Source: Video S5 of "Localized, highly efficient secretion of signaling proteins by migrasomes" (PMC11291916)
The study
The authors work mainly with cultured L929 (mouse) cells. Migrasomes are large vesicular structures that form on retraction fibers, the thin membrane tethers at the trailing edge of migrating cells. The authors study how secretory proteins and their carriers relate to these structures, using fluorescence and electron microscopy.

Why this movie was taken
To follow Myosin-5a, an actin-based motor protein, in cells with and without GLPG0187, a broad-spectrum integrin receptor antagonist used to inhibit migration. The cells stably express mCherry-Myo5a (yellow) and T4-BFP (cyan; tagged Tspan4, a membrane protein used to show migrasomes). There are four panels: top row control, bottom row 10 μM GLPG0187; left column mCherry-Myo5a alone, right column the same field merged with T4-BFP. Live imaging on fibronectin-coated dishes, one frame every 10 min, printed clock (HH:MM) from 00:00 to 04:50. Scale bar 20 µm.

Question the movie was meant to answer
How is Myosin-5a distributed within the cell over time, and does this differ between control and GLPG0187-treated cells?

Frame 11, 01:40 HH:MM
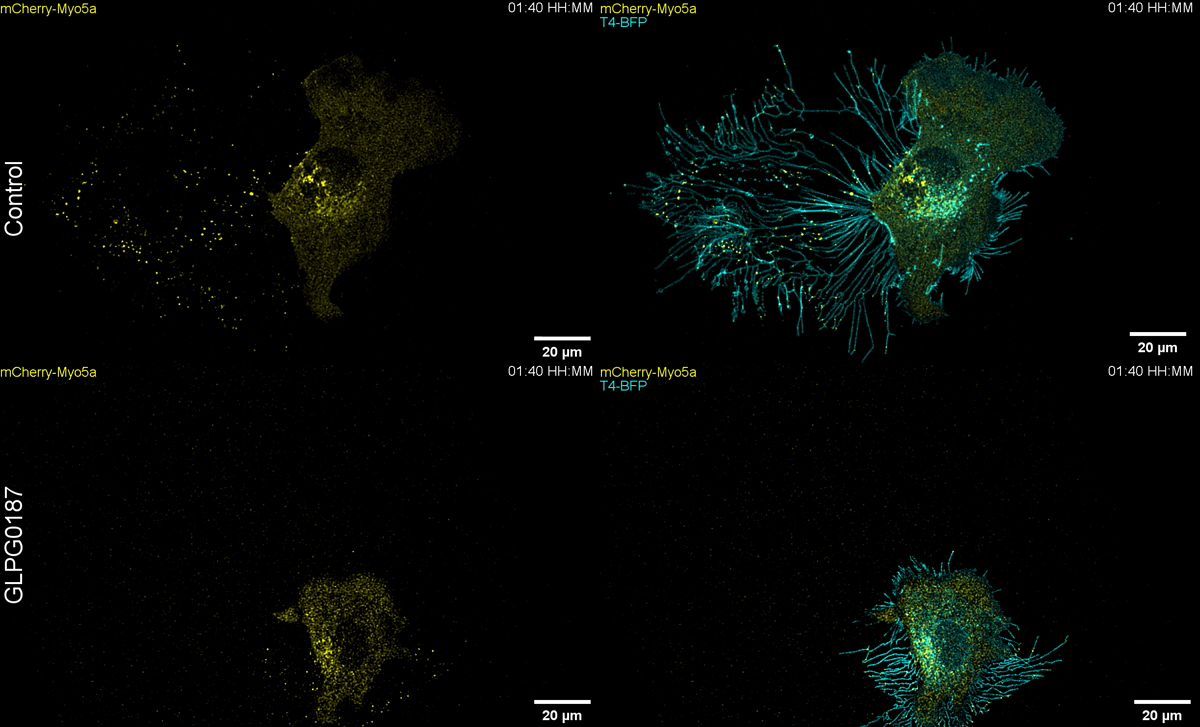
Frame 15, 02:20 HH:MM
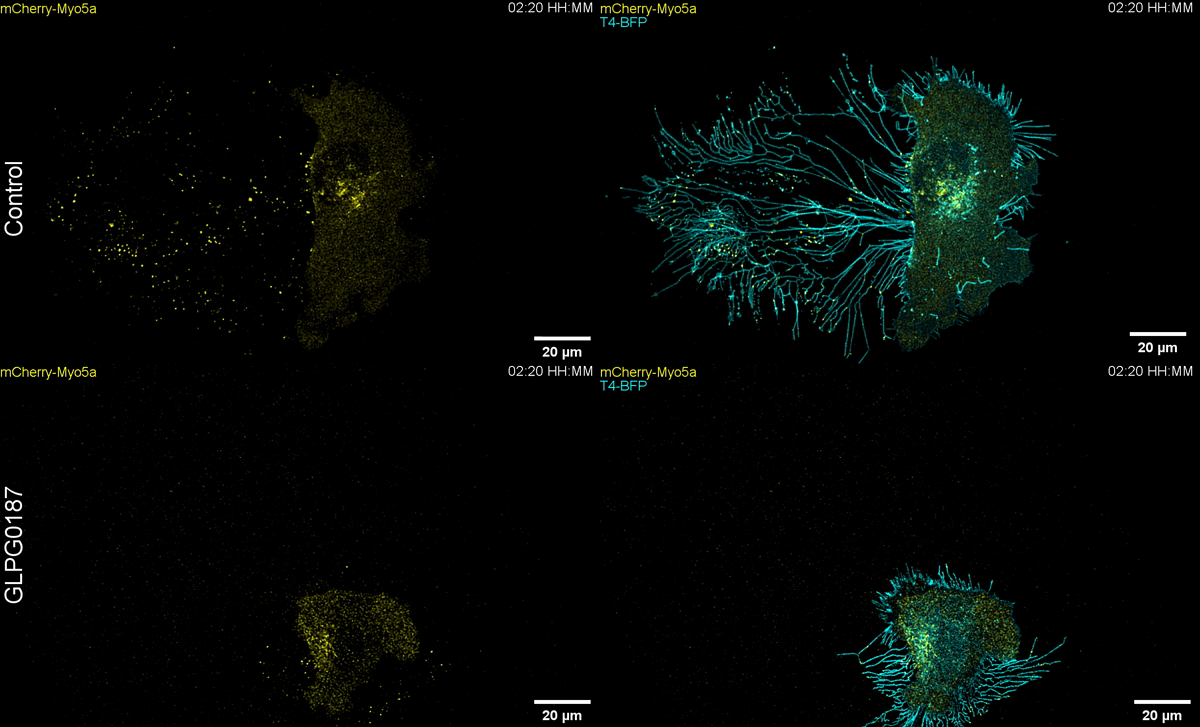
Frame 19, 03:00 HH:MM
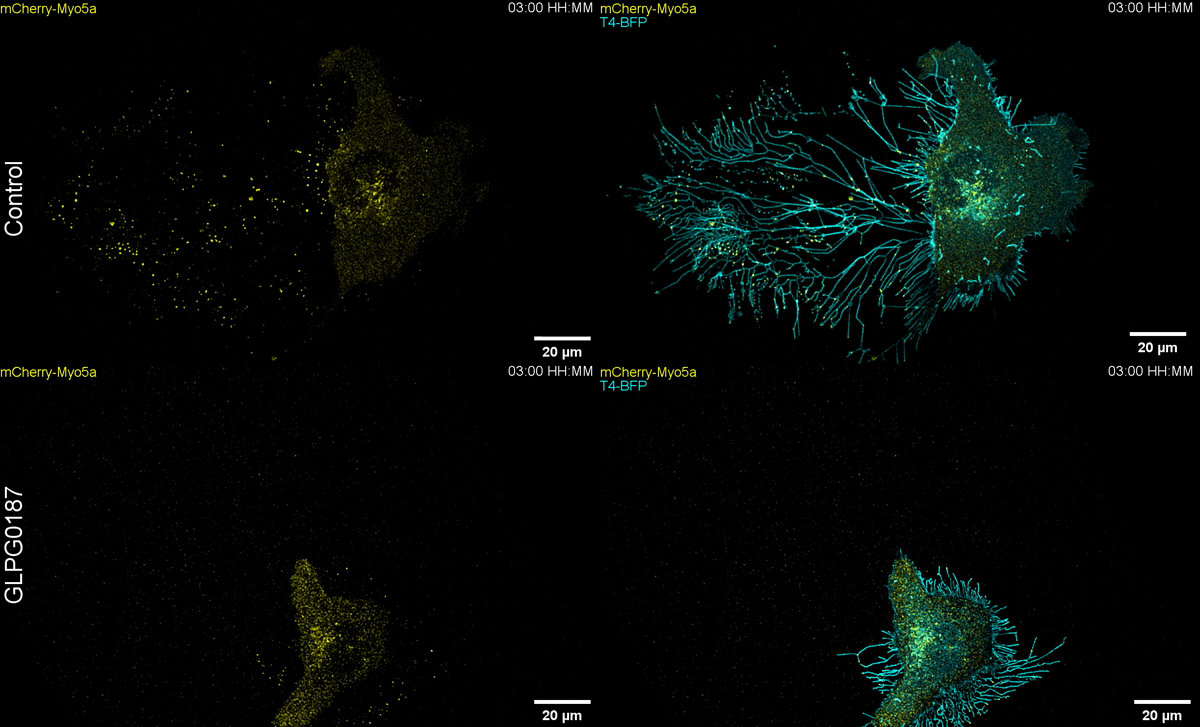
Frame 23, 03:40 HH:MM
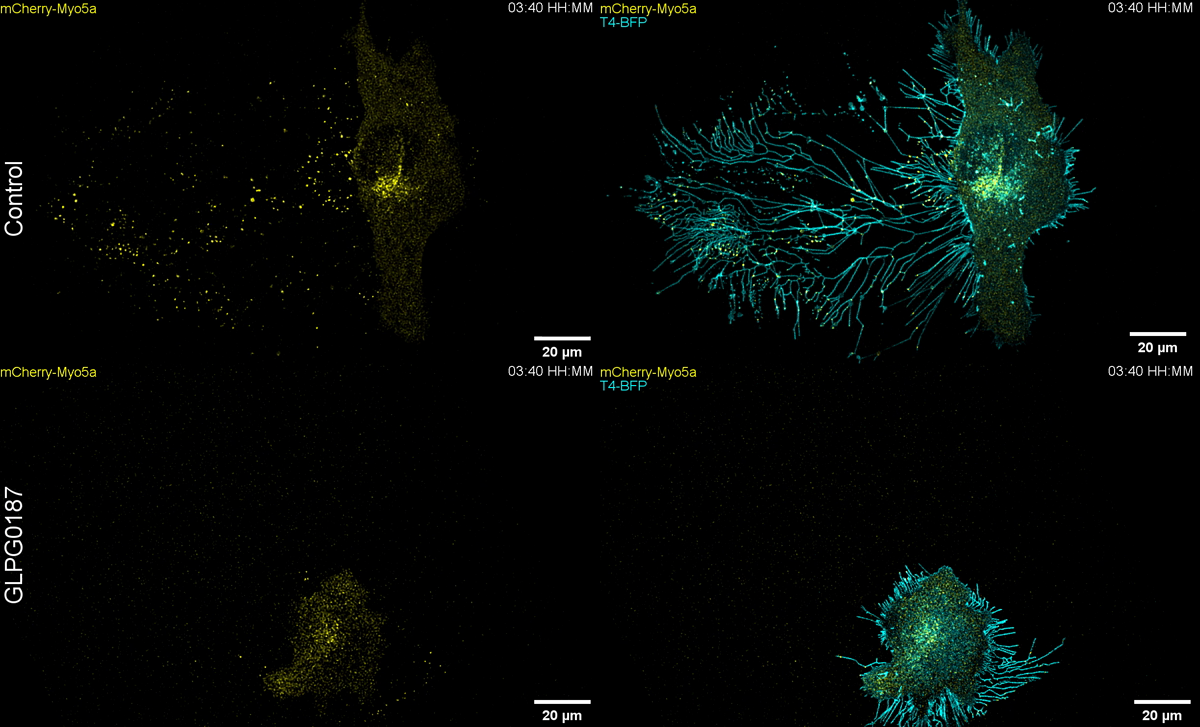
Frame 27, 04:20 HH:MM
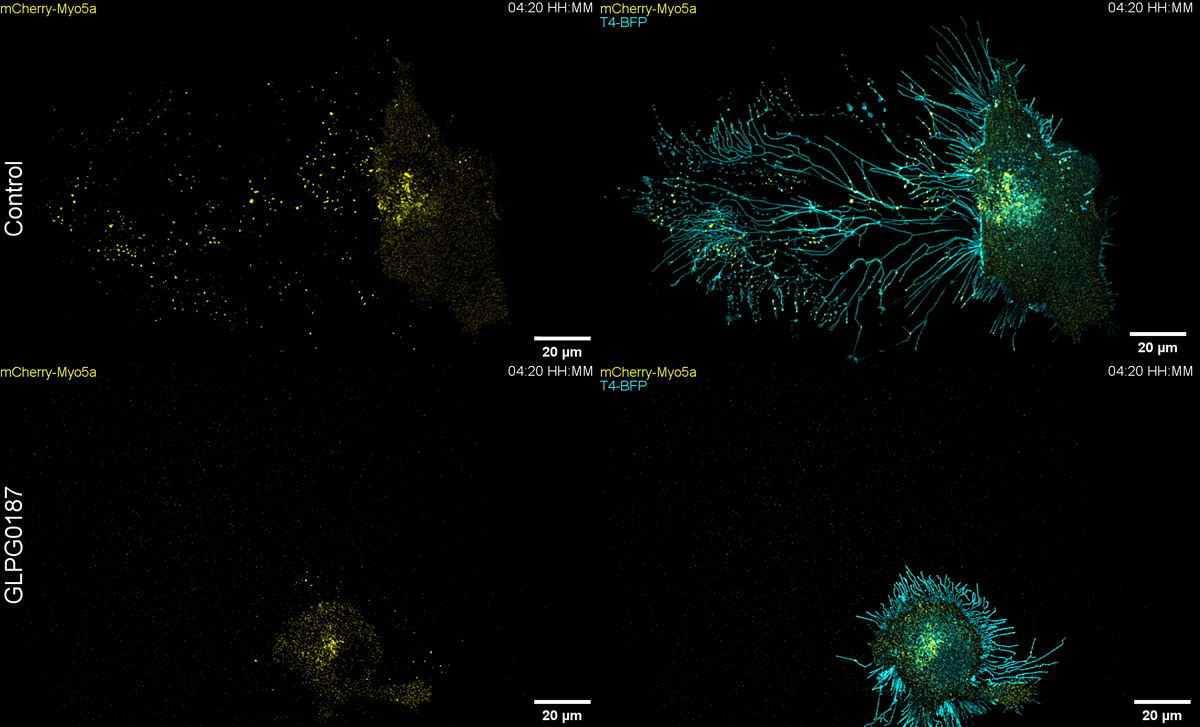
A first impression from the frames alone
Myosin-5a seems to leave the juxtanuclear pool in repeated rearward bursts, each followed by new puncta just behind the edge. Seen: the juxtanuclear pool is not steady. It loosens into granules toward the rear at about 01:20-01:50, 02:40, 03:10 and 04:10-04:30, and is compact in between (for example 03:40-03:50). Puncta crowd the rear edge around 02:20 and 03:10, and fibers just behind the edge hold more puncta in the frames that follow (03:00, 03:20-03:40, 04:30-04:50). Inference: delivery to fibers may come in pulses set by loosening of a central store, for instance by a switch between microtubule and actin transport or by centrosome/Golgi repositioning, rather than as a constant flux. Nucleus and edge movement would also change the spacing, and with 10 min sampling the order is suggestive only.

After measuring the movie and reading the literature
Motor-protein store loosens before some new trail spots
In one crawling cell, the central store of a transport motor loosened about four times, and new motor spots just behind the cell clearly peaked about ten minutes after only one or two of these, so a link is possible but weak, rests on one cell and was not seen in the other movies.

What is missing comes first. Nothing here follows material from pool to fiber, the inner-pool result was not controlled for edge speed, no known positive was injected, and the claim rests on one cell.

A migrating L929 cell carries Myosin-5a in a cluster beside the nucleus and leaves bright puncta on the fibers behind it. The first reader saw the cluster loosen and tighten, with more fiber puncta after each loosening.

The loosening is real. Pool spread is 5.3-6.0 µm at frames 3-8, peaks at 8.8 µm (01:50), 9.3 (02:40), 8.2 (03:00) and 8.0 (04:30), and is compact at 03:40-03:50. These are mostly the reader's times, though some named frames are not loose and some loose ones were unnamed.

"Each followed by new puncta" is not supported. Near-edge new puncta clearly peak after 1 of 4 loosenings (02:40) and arguably a second (04:20-04:30); at 01:30-02:00 they rise together with it, and at 03:00-03:10 there is no clear peak. Brightness behind the edge rises after the later episodes but not the first, and pool spread does not predict it overall.

Across the series there is a borderline lead: r=0.64 at one frame, but the best of 48 choices has p=0.052. Without the outer 5 µm the lead stays directional (r=0.44-0.68 forward, about 0.1 backward), with p from 0.005 to 0.25 by threshold. Controlling for edge speed lowers the whole-pool value to 0.01-0.46, and to -0.39 in the strictest exposed-fiber test. Uncovered puncta follow edge speed (r=0.63), and arrivals on exposed fibers are near Poisson.

It repeats in 0 of 4 other movies. Rab8a is negative, Rab11a has few events, the 90 s Myosin-5a movie shows no forward link though its puncta are bursty over 10 min, and the super-resolved movie shows edge clusters without the whole pool. All are weak tests.

The source paper reports rear polarity, edge clusters and streams into migrasomes; Fig. 5a shows this cell at three times without a time course and Fig. 3 shows edge clusters. Figs S1 and S2 stayed unopened. Opposing microtubule and Myosin-Va transport in melanocytes is a known route to loosening.

My judgement: the pool changes shape, most likely with cell and nucleus rearrangement and uneven retraction. Pulsed delivery remains possible and unproved.

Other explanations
(a) Pulsed release from a central store (about 15%). For: inner-pool lag +1 r=0.44-0.68, lag -1 about 0.1; brightness behind the edge rises after 02:40 and 04:20-04:30; S3 burstiness. Against: a clear following peak in only 1-2 of 4 episodes of 1 cell, family-wise p=0.052, partial correlation down to 0.01, no repeat.
(b) Chance and selection in a short autocorrelated series (about 20%). For: 48 choices, p up to 0.25, non-blind windows. Against: positive sign at all thresholds, stable to dropping windows.
(c) Focus, dimming or detection (about 5%). For: dimming; far puncta gained at frames 12-14. Against: far-trail brightness flat then (42.3-42.5).
(d) Microtubule-actin switch or Golgi/centrosome move: mechanisms for (a), untestable here without a marker.
The GLPG0187 cell is no clean negative: its pool mask jumps to bright lobes (Rg CV 0.51 against 0.13 in control). Taken at face value it would also say that loosening is not special to migration.

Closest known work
Nearest: PMC11291916 (opened in passages, source paper): same protein and same cell; rearward polarity and batch-like delivery from edge clusters are already reported. Left as new: only the repeated loosening of the juxtanuclear pool (1 cell) and an unproved one-frame lead over new puncta.
PMC4131108 (opened): melanosome spread is a balance of microtubule centripetal and Myosin-Va/actin centrifugal transport; explains loosening in principle, but for melanosomes under perturbation, not spontaneous cycles in a migrating cell.
PMC7380942 (opened): periodic GTPase waves reach the rear with retraction; no vesicles or Myosin-5a.
PMC7359353, PMC2533098: seen in search lists only, not opened.

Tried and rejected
GLPG0187 pool measures: mask jumps to bright lobes. First S4 edge tracing: exterior area jumped; redone. S7 failed because the scale bar was not read; redone with an estimated 3.45 px/µm. S3 scripts failed before a check. Final puncta density by edge-exit time: noisy (0.6-5.4 per 100 µm² before frame 29), no clear match to loose episodes. Circular-shift p values have a floor near 0.05, so phase surrogates were used. Not run and no calls left: positive-control injection, inner-pool correlation controlled for edge speed, Figs S1 and S2.

